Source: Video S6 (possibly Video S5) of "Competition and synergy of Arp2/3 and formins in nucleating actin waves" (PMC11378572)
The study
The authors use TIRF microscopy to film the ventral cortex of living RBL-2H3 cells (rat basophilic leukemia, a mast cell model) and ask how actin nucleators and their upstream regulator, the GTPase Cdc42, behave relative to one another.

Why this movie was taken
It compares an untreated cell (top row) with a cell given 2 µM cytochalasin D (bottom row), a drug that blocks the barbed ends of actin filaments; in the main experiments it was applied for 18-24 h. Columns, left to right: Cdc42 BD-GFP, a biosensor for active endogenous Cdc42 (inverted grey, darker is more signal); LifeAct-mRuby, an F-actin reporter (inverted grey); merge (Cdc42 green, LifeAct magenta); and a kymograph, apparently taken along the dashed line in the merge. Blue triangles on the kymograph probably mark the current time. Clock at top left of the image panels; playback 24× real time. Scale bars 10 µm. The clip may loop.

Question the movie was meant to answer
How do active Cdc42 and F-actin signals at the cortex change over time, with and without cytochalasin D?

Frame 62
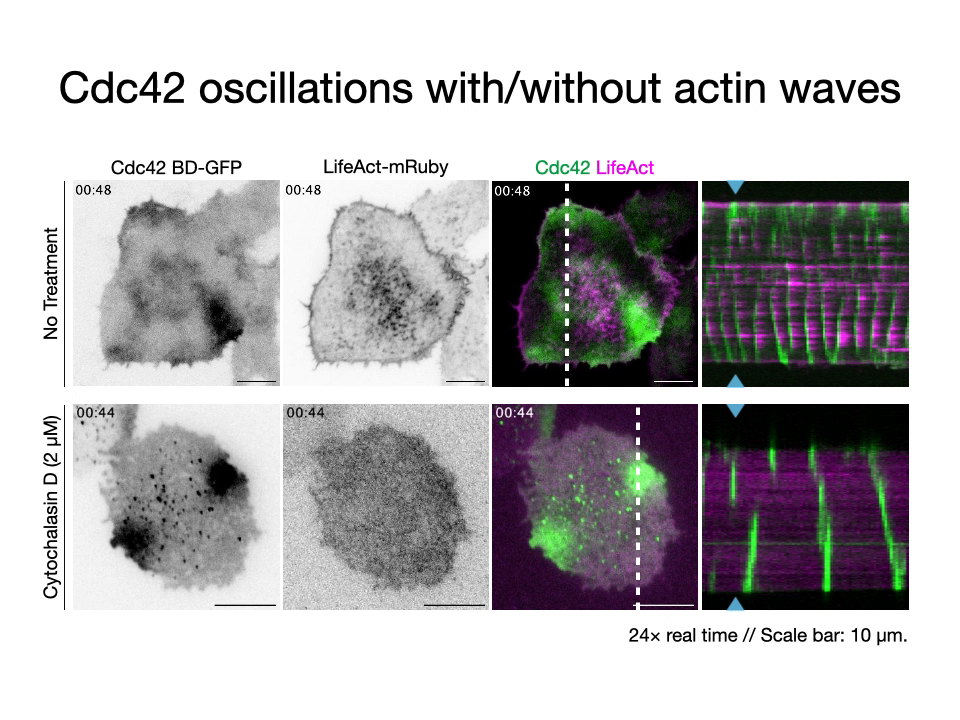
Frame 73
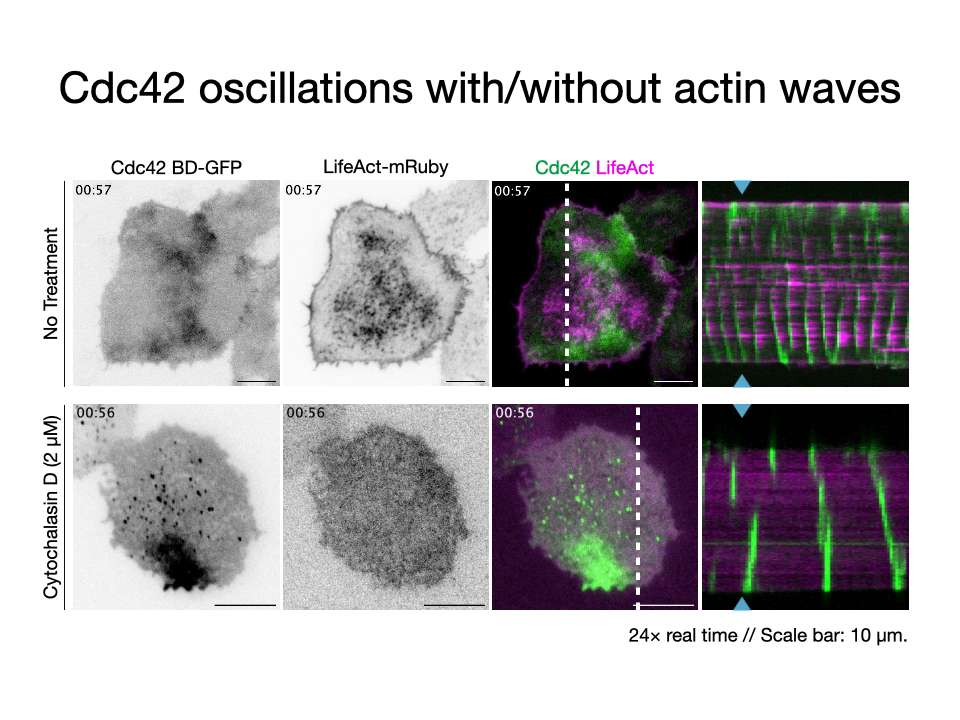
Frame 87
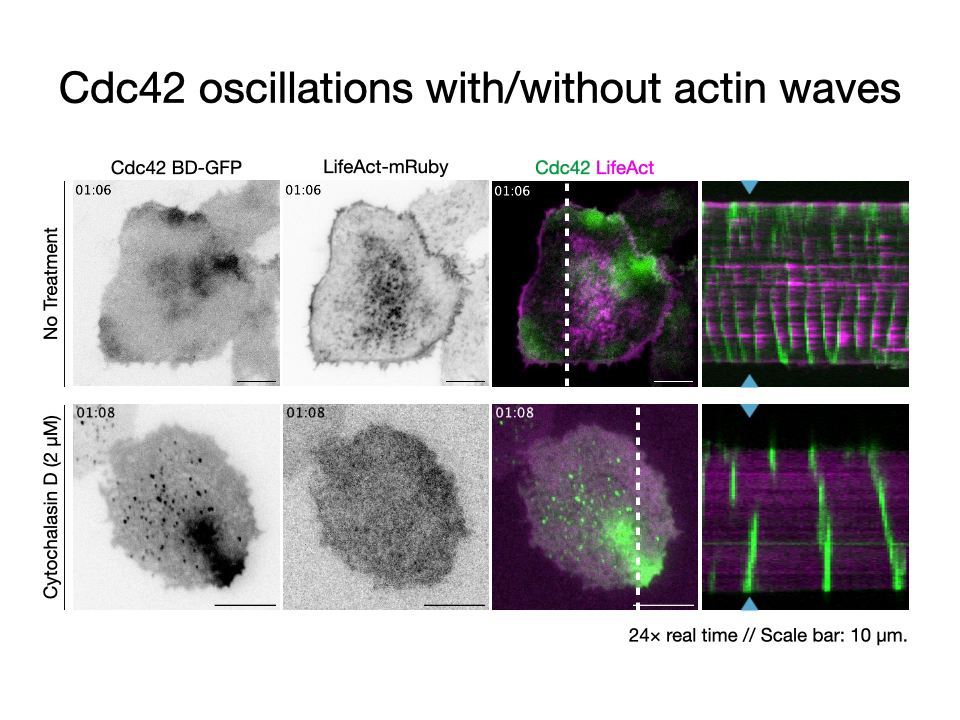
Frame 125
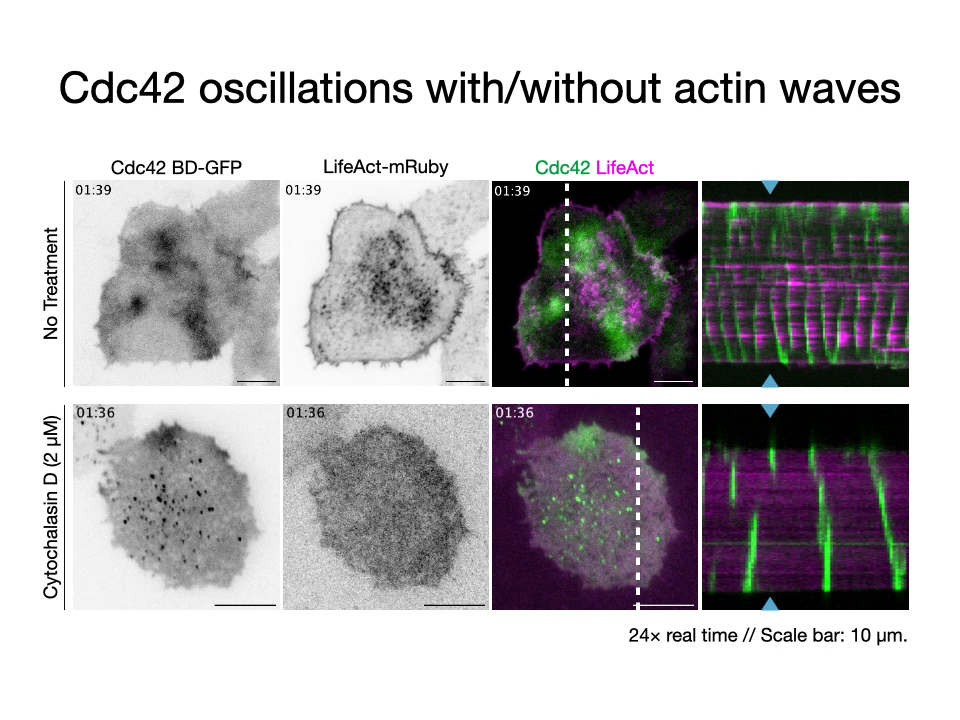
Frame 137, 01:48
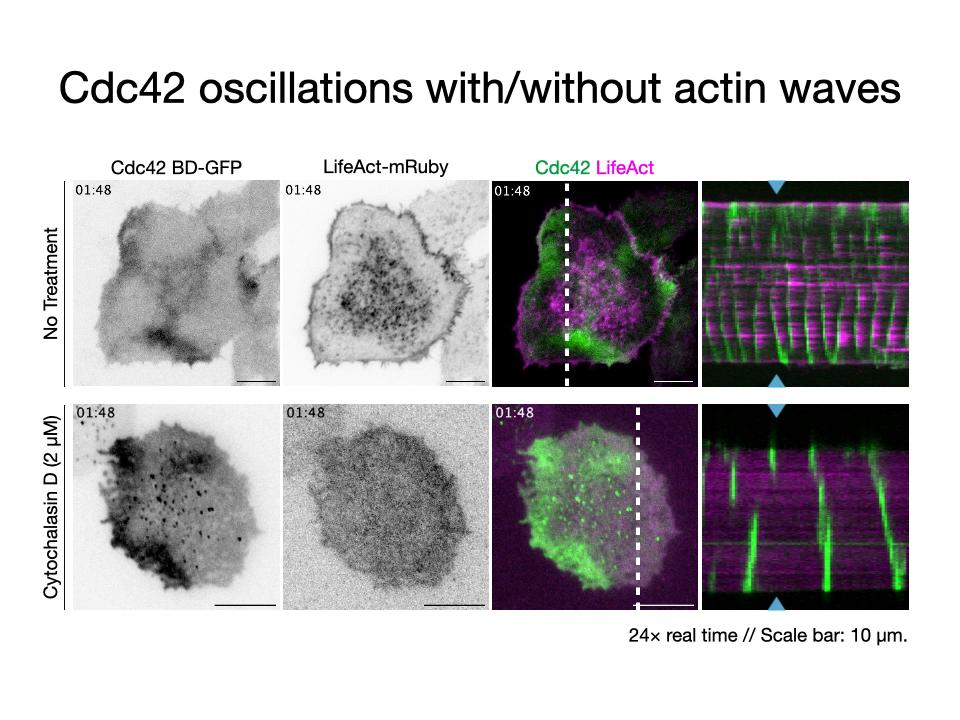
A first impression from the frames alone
Active Cdc42 waves nearly vanish, then reappear farther along the same path at about the same pace. The strong bottom-edge domain (00:56) is dim at 01:00 and strong again about 6 µm onward by 01:08-01:16. It then falls almost to baseline at 01:24, leaves only a faint edge focus, and surges at the upper right at 01:40. The upper-edge wave does the same: it is a haze at 04:00, a small focus at 04:08 and a large patch at 04:20. In a simple excitable medium a wave below threshold should die. Continuing at the same pace suggests a carrier that this biosensor does not report, such as a GEF, phosphoinositide or F-BAR wave, with Cdc42 output rising and falling on top of it. Amplitude alternation in partly recovered membrane, or unrelated ignitions that happen to line up, could also explain it.

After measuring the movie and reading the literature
Cdc42 waves dim, creep along edge, then flare
In one mast cell whose actin waves were removed by a drug, two waves of active Cdc42 faded to a small faint spot at the cell edge and then flared up farther along, and pulses in that cell tended to be taller where the membrane had rested longer.

Untested first: nothing upstream of Cdc42 was imaged under the drug in the movies I opened, so cause is inference, and the main relation barely repeats outside one cell.

Active Cdc42 in this cytochalasin-treated mast cell travels along the edge as a broad patch. The first reader saw it nearly vanish twice and reappear farther on, and proposed a hidden carrier. I unwrapped the edge into a position-time map.

Dimming and revival are real in 2 of 2 events. In the second, edge signal falls from 173 to 48 grey levels and regains 158, a moving focus is present throughout, and the path beats all 190 random lines. It slows while dim, 0.47 against 0.70-0.75 µm/s. The first is less secure: signal falls from 152 to 39 at 01:24 and regains 159 at 01:40, but in the 01:24 frame the focus is only the third-highest edge maximum, about 2.4 noise units up, and the strict extrapolation beats just 92% of random lines. From 01:28 it is clear. Its earlier 01:00 dip is shallow at the edge. Background and puncta are steady, which argues against a focus artefact.

No carrier is required in the second event, because Cdc42 signal persists; in the first it cannot be excluded. The reading I favour is incomplete recovery. In this one cell, pulses after longer rest are taller: rho 0.52, cluster interval 0.33-0.64, and 0.50 outside the two events. It survives centring by place (0.51) and appears in 4 of 5 tracked waves. Against it, the fifth wave shows none, pulses after very short rests break the order, timing from the last strong pulse weakens it to 0.36, it explains about a quarter of the variance, and rests in the first event differ by one or two frames. An oncoming focus may add to that surge. Previous pulse height has no influence, so alternation is not shown.

Outside this cell: of three S5 cells, one exceeds its null, marginally, one falls inside it and one shows nothing; a CA-FMNL1 cell goes the other way. One S5 cell has a possible dim stretch. One untreated cell shows no relation.

A phase wave would also ignore height, and has been argued for FBP17 in these cells (PMC5762918). I cannot exclude it.

The source paper reports the waves and longer period; Figs 3, S3 and S4 show uneven peaks and broken streaks without comment. Disconnected, recovery-limited waves are known in related systems. This is a modest new case of a known kind.

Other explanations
(1) Phase wave: neighbouring oscillators fire in a preset sequence, so pace ignores height. About 22%. For: PMC5762918 argues FBP17 waves in this cell system are pseudowaves. Against, weakly: case 2 slows while dim. No test here separates it.
(2) Hidden carrier wave, as first proposed: about 10%. For: case 1 is near baseline for one frame (84 s) and resumes near its path; phosphoinositide waves are known in these cells. Against: case 2 shows Cdc42 signal throughout, so none is required. Untested, not excluded.
(3) Unrelated ignitions that line up: about 20% for case 1 (92% line score, ambiguous 84 s frame, a separate upper-edge ignition at 01:28-01:32), about 5% for case 2.
(4) Cell-wide gating: under 5%. Whole-cell signal falls at the dips, but ridge height does not rise with activity elsewhere (pooled rho -0.18; R6 alone +0.50, R4 -0.75).
(5) Weak spot on the right edge: under 10%. Several dips lie at arc 18-35 µm, but the same places also fire strongly and the within-location relation remains.
(6) Focus, bleaching or splice artefact: about 2%.

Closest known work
Nearest: PMC5762918 (opened), Cdc42/F-BAR cortical waves in immune cells modelled as pseudowaves, speed little dependent on diffusion. Same: cell system and pace. Differs: FBP17 reporter, no cytochalasin, no dim-and-revive event in passages read.
PMC6432713 (opened): Dictyostelium Ras waves persist without PIP3 and become 'zigzag or disconnected'; refractory behaviour stated. Differs: organism, GTPase, no interval-height test in passages read.
PMC13281794 (opened): mitotic mast-cell Cdc42 waves; PI(3,4)P2 turnover sets period, low-dose Cdk1 inhibitor lowers amplitude but not period. Differs: mitosis.
PMC11079865 (opened): simulated PIP3 waves without F-actin, guided along the contact line and slowed by their inhibitory tail. Differs: model, PIP3.
PMC9206115 and PMC4897501: search results only.
Left as new: the two edge-hugging dim-and-revive events and the interval-height relation in one cytochalasin-treated mast cell.

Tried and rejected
Automatic ridge linking lost the known case 1 wave, so its zero dips in S5 are not evidence of absence. Alternation with previous pulse height: rho 0.02, not found. Cell-wide gating: not supported. My first claim that the focus is clear in every dim frame failed at 84 s and is withdrawn. The intended quiet-frame baseline was partly spoiled because a new wave starts at 140 s. Arc 50-66 µm left out because the mask cuts the upper-left edge. Third S5 cell is dim and overlapped.

